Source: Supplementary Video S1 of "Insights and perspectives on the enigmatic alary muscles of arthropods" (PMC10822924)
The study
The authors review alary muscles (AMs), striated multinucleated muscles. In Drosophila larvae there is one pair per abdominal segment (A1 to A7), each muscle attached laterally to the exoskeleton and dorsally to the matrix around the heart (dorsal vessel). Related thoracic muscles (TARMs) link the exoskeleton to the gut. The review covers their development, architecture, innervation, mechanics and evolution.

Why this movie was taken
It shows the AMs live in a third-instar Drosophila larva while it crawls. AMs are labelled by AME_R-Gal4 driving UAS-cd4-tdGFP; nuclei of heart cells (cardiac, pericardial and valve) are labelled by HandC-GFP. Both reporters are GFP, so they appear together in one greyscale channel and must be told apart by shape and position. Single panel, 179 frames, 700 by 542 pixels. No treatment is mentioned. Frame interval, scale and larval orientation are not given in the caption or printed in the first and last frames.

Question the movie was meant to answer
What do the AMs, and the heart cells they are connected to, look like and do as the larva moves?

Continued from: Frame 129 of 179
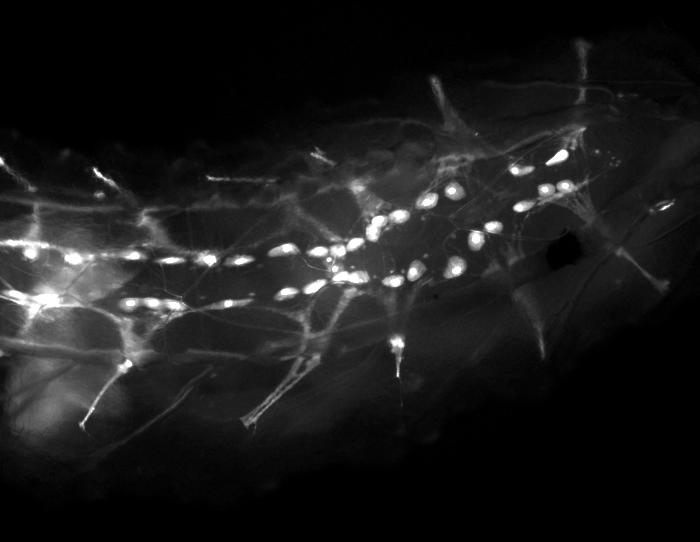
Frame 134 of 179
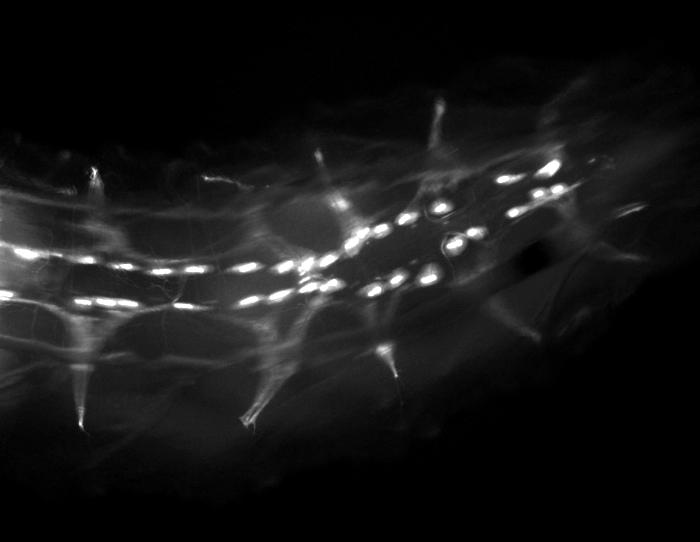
The heart's new slide has become another visceral piston: the wall has stopped, but the heart keeps moving and speeds up slightly. Front pericardial cells advance about five times as far as the last cluster, so the cardiac line is drawn out and its two rows come closer together at mid-body. Blurred tissue at the front slides ahead with them, as if viscera lead.

The alary muscles (AMs) unload around fixed anchors. On one flank, the frontmost arm swings from oblique to perpendicular and the long mid-body arm tilts upright, each appearing about a fifth shorter. Opposite, a straight arm shortens and turns wavy, so it has gone slack. With AMs now slackening, recoil cannot easily sustain this slide; fluid pressure or visceral traction is likelier.

Late on, rear attachments on both flanks draw toward the midline, and one moves forward. This may be the tail contracting or lifting before a forward wave, though defocus there leaves this uncertain.

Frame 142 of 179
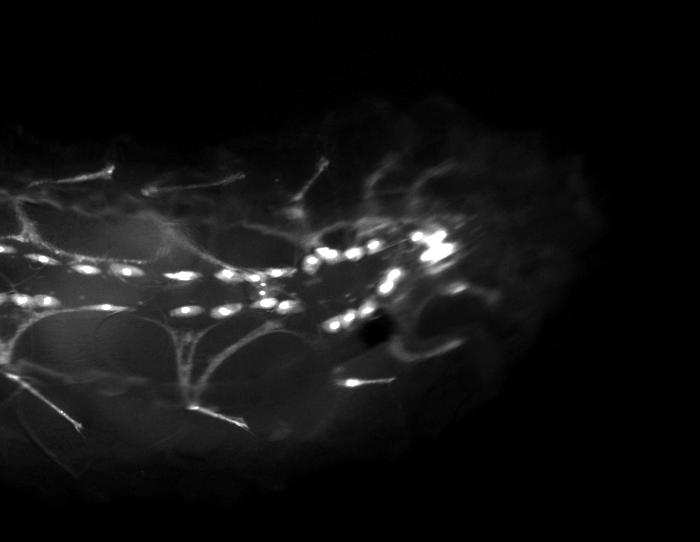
The tail contraction I suspected is now clear: rear lateral attachments on both flanks move strongly forward while most mid-body anchors stay put, as if the rear is driving the heart into a new stride. The whole heart slides forward, but its last cluster travels farthest and the cells just behind mid-body least. Rear cells therefore crowd together while the front part draws out, so the pull-dominated gradient of the last note has become a push from behind plus continued forward traction. The rear also swings back into line with the body.

The alary muscles (AMs) switch together around fixed anchors. Mid-body outer arms pivot from upright or leading to trailing; one lengthens by over a third, and the wavy arm opposite straightens, so its slack is taken up. Their inner branches spread into sharp Y-shapes, probably under tension, though better focus contributes. A rear arm instead bends into a J as its anchor advances, suggesting slack. The front heart slows late, which recoil or a weakening push could explain.

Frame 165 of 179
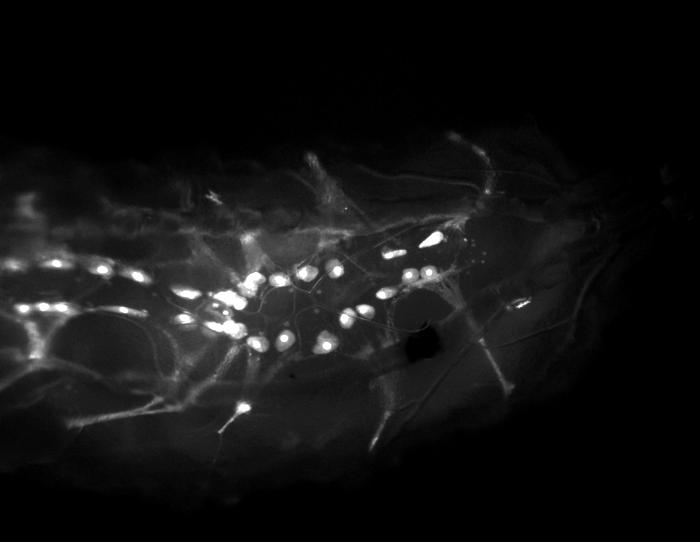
The forward peristaltic wave now completes what the visceral piston began: it sweeps from the tail into mid-body, and the wall overtakes the heart. Lateral attachments on the clearer flank move forward one after another, those nearest the tail first and the front-most visible ones only late. Behind the wave, the tail stops and its attachments spread outward as the segments relax.

Each alary muscle (AM) reverses as its anchor passes. A mid-body arm swings from trailing through upright to a long forward lean, ending over half longer than before, though tilt may contribute. The rear J-shaped arm uncoils and its rearmost neighbour straightens, so both have lost their slack.

Before the wave arrives, the mid-body heart slips slightly rearward, possibly by AM recoil. Crowding of heart-associated cells then travels forward, from the rear cluster to the probable valve, which is itself carried forward late. The cells left behind separate and round up, suggesting the wave compresses the heart locally and briefly.

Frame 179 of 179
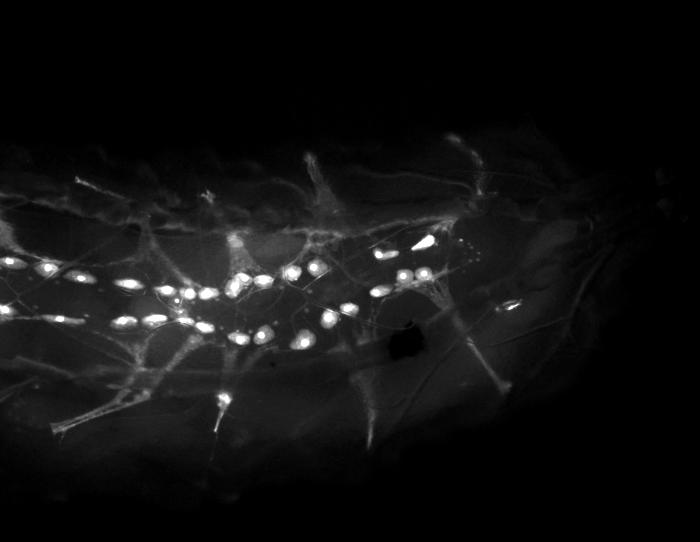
The heart now catches up with the wall as the forward wave leaves the visible mid-body. The clearer flank's front-most visible lateral attachment advances early, then stops with those behind it. Heart-associated cells keep moving, quickly at first and then more slowly: those ahead of the probable valve travel several times farther than the rear clusters. The crowding around the valve therefore opens into separate cells, supporting my view that the wave compresses the heart only briefly.

The alary muscles (AMs) unload again. The long forward-leaning mid-body arm shortens by roughly an eighth as its inner junction gains on its anchor, and two arms behind it swing upright; the rearmost barely changes. Elastic recoil of these AMs could help pull the heart forward, but re-lengthening segments, visceral traction or the start of another piston are also possible. Across the movie, AMs have repeatedly pivoted, slackened and re-extended as two-way tethers, although active contraction has not been excluded.

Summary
Alary muscles (AMs) tie the heart to a body wall that moves on a different schedule, and they pivot, slacken and re-extend as their two ends pass each other. The frame interval is unknown, so times are frame numbers, and anterior is inferred. The larva makes three forward strides, each a slide of the heart past a nearly fixed mid-body wall followed by a tail-to-head body-wall wave that overtakes it. The first slide fills frames 1–20 and its wave about 20–59; by 76 the front bends sideways, probably a head turn, leaving AMs crumpled on the inner flank and extended on the outer. The second slide runs about 75–90 and its wave climbs from tail to front by about 120. The third slide is under way by 129, and its wave crosses visible mid-body by about 170. One mid-body attachment starts its step near 28, 97 and 150, each time landing close to where its forward neighbour had stood. AMs reverse their lean as each wave passes, and heart-associated cells crowd and then separate. Fluid pressure or visceral traction probably drives the slides, with AMs yielding largely passively.

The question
The movie answers the question partly. AM appearance is clear: slender outer arms with flared lateral attachments join branched inner arms beside the heart (frames 1, 20, 179). Their behaviour is also clear: one folds into a loop while others are extended (20), the flanks become asymmetric during bending (76), and a mid-body arm swings from trailing to a long, straight forward lean as the wave passes (85–114). HandC-GFP shows rows of heart-associated cells, mostly probable pericardial cells, that travel, crowd and separate (105, 129, 179); cardiac and valve cells are harder to identify in the shared channel. The movie does not measure tension, separate active contraction from elastic recoil, or resolve the heartbeat. Tilt, defocus and motion blur make apparent lengths and widths approximate.

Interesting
First, the heart moves before the local wall, and some outer arms buckle (frames 1–20, repeated at 76–81 and 129–134). AMs may allow free travel and restrain only near its limits. I am confident of the movement, less of the mechanics. Imaging calcium in AMs during crawling, and laser-cutting single arms, would separate contraction, recoil and slack.

Second, pericardial cells become somewhat less elongated as the stretched heart line relaxes (20–35, 90–120). Crawling may rhythmically strain them, possibly affecting their uptake or signalling. I am moderately sure of the shape change, since blur contributes; the function is a guess. Fast volumetric imaging with a membrane marker, then uptake assays in immobilised larvae, would test it.

Third, one mid-body outer arm shows two parallel strands with cross-links whenever it rests in a forward lean (1, 49, 114–129, 179), yet looks like a single line at 105–110 when already almost as long. This favours a flat ribbon seen on its face or its edge over a change with stretch, though a split fibre is possible. I am sure of the appearance only; confocal imaging of actin, membrane and nuclei would distinguish these.

